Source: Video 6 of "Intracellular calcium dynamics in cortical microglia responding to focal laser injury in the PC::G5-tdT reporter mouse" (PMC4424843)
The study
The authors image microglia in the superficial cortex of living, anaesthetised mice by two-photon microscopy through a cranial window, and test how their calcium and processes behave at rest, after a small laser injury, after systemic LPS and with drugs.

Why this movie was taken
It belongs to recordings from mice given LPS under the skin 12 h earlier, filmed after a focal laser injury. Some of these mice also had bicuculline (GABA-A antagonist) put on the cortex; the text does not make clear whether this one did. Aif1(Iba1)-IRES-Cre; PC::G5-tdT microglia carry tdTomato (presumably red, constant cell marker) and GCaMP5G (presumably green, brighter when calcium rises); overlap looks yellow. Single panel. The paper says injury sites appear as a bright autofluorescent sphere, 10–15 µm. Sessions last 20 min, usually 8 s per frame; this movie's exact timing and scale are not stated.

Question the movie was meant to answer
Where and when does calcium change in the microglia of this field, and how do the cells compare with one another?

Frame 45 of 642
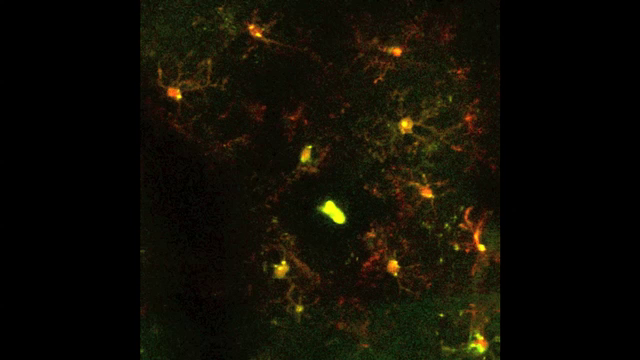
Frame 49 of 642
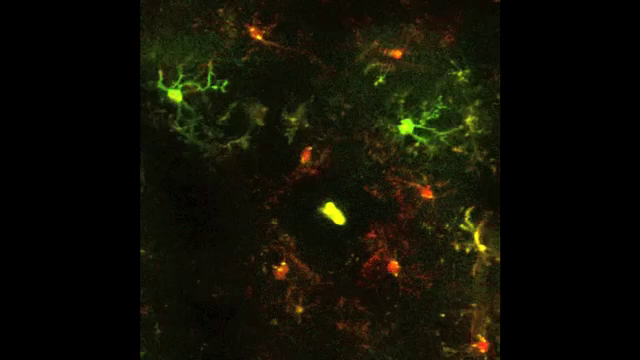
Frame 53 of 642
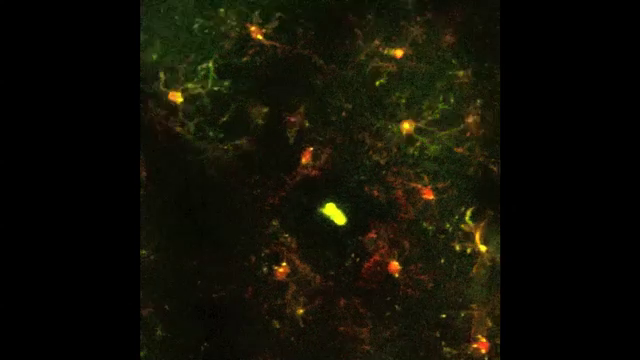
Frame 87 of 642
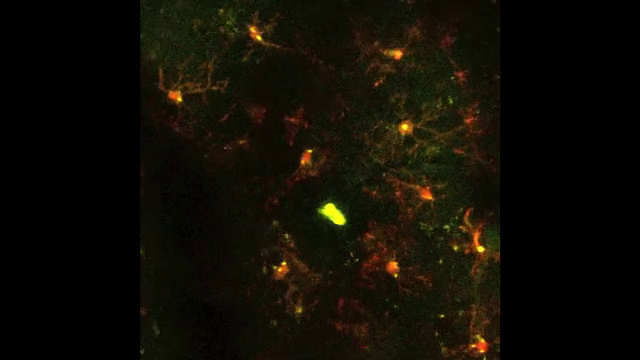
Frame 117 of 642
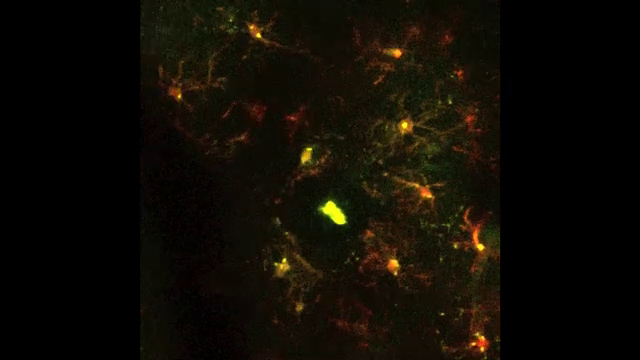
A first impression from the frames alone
Two abrupt field-wide calcium events in microglia and diffuse tissue signal, each caught mid-scan. Seen: at 45 and 129 GCaMP5G rises below a straight scan-parallel edge without matching tdTomato, and at 49 and 131 distant arbors read early in the next scan light through soma and branches. They fade within an image or two. Established: microglial transients are usually described as sparse and cell-autonomous, although synchronous activity is reported with this reporter under LPS plus bicuculline. Inference: a common fast trigger such as a network burst reaches distant microglia; the haze may come from out-of-focus microglia or other reporter-carrying cells.

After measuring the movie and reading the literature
Brain immune cells flash together in sudden bursts
Twice in this one movie, calcium signal jumped within about a second at most in tissue and in well-separated microglia; the paper already reports and pictures both events, but not their sharp scan-line onset, the diffuse glow, or the simultaneous loss of calcium signal in microglia beside the wound.

Microglia in anaesthetised cortex are usually quiet, so two moments when separated cells light up together deserve a check. What cannot be tested here comes first: there is no neuronal recording, so the trigger is inferred.

The events are real. In tissue between cells GCaMP5G jumps by 11 grey levels across a scan line in frame 45 and by 4 in 127/129, against a median step of 0.94; tdTomato never steps by more than 2.0. Of 19 tdTomato-defined regions, 11 rose at event 1, 12 at event 2 and 11 at both. 'Field-wide' is too broad: 7-8 regions did not rise, and the wound halo and dark left region barely changed. Some motion is present but cannot make a green-only step.

Because each image is built line by line, the edge is a clock. At 8 s per image, haze rises in 0.3-0.75 s. Event 1 has two edges about 2 s apart and may be two local bursts. Edges lie close to the scan lines, so the order in which cells seem to fire is largely scan timing, though edge fits are noisy. A similar green-only onset appears in 1 of 4 other movies, the bicuculline Video 8, with a slower edge; Video 7 has local events only and Videos 2 and 5 none.

None of this makes the main finding new. Figure 4D is this field, with events at 63 and 223 s; the legend calls them waves and the text proposes epileptiform activity. The paper does not discuss onset, haze or wound-side cells. I think a neuronal burst about 65% likely. Against it, a later study saw microglial calcium follow neuronal change only after 6-15 min. The haze could come from fine microglial processes or from reporter-carrying deep neurons, visible in Figure 1; correlation did not decide.

One feature may be worth pursuing. All 5 regions within 96 px of the wound lost 31-45% of green/red at event 1, and 4 of 5 lost 15-31% at event 2. The four nearest fell on average by 42% and 25%; nowhere else before frame 300 did they fall by more than 6% over the same interval. Between events the traced wound-side somata climb together (r = 0.93-0.98). Against a switch-off by the burst: two events in one movie, one cell falling partly before the edge, a third rise fading unaided, and a grouping made after the fact. The paper's analysis scores upward peaks, so such falls would go uncounted. Fast imaging with field potentials, counting resets over many bursts, would test it.

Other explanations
1) Detector, gain or laser step (<5%): red steps <=2.0 against green 11; halo and dark region barely move; haze decays slowly; wound-side regions move the opposite way. Against this dismissal: none found.

2) Motion or focus (<10% as main cause): red displacement dipoles exist at frame 49 and red changes by -21% to +17% in some firing regions, so amplitudes there are imprecise; but green/red rises are 25-185% and haze red is steady. The paper notes waves coincide with brain motion.

3) Front travelling cell to cell, or spreading depolarisation (<10%): edges are near-parallel to scan lines, about 14-18 rows (0.3-0.4 s) over some 210 px in event 1; event 2 tilt is inconsistent, with two column fits some 30 rows off. At a rough 0.5 micrometre/px inferred from wound size, 2-5 mm/min would take over a second. Event 1's two edges do leave room for two successive local events. Order of cells between images is largely raster timing.

4) Purinergic or astrocytic trigger without a neuronal burst (about 20-25%): not tested by this movie; PPADS in the paper reduced transients generally, but its effect on synchronised events is not given there.

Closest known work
PMC4424843 (source, opened): nearest; same two events, same proposed cause. Left as new: onset timing, haze, and the simultaneous wound-side fall.

PMC5713335 (same group's 2017 review, passages opened): reuses synchronous microglial images from the paper, captioned LPS + bicuculline, within a 20 s interval. Passages read do not treat onset, haze or falls.

PMC7402678 (awake mice, passages opened): microglial calcium rises 6-15 min after neuronal change; spreading microglial waves one day after kainate; discusses a possible real-time widespread low-level signal, untested. No abrupt wound-side fall in passages read.

PMC6386999, PMC10791787: search results only, not opened.

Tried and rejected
Detector or laser step, tested with red, halo and dark region (rejected). Motion or focus, tested with red difference images and red-normalised regions (present but minor). Blended and repeated video frames: each raw image spans about 4 movie frames, so only image-to-image steps were used. Bottom-to-top scanning: would need abrupt offsets and gradual onsets; disfavoured. Travelling front: tilt does not support it. Haze source by correlation with tdTomato: did not discriminate. Chance timing of wound-side falls, tested against all other intervals in frames 1-300: not matched elsewhere. First detector script crashed and was rerun.

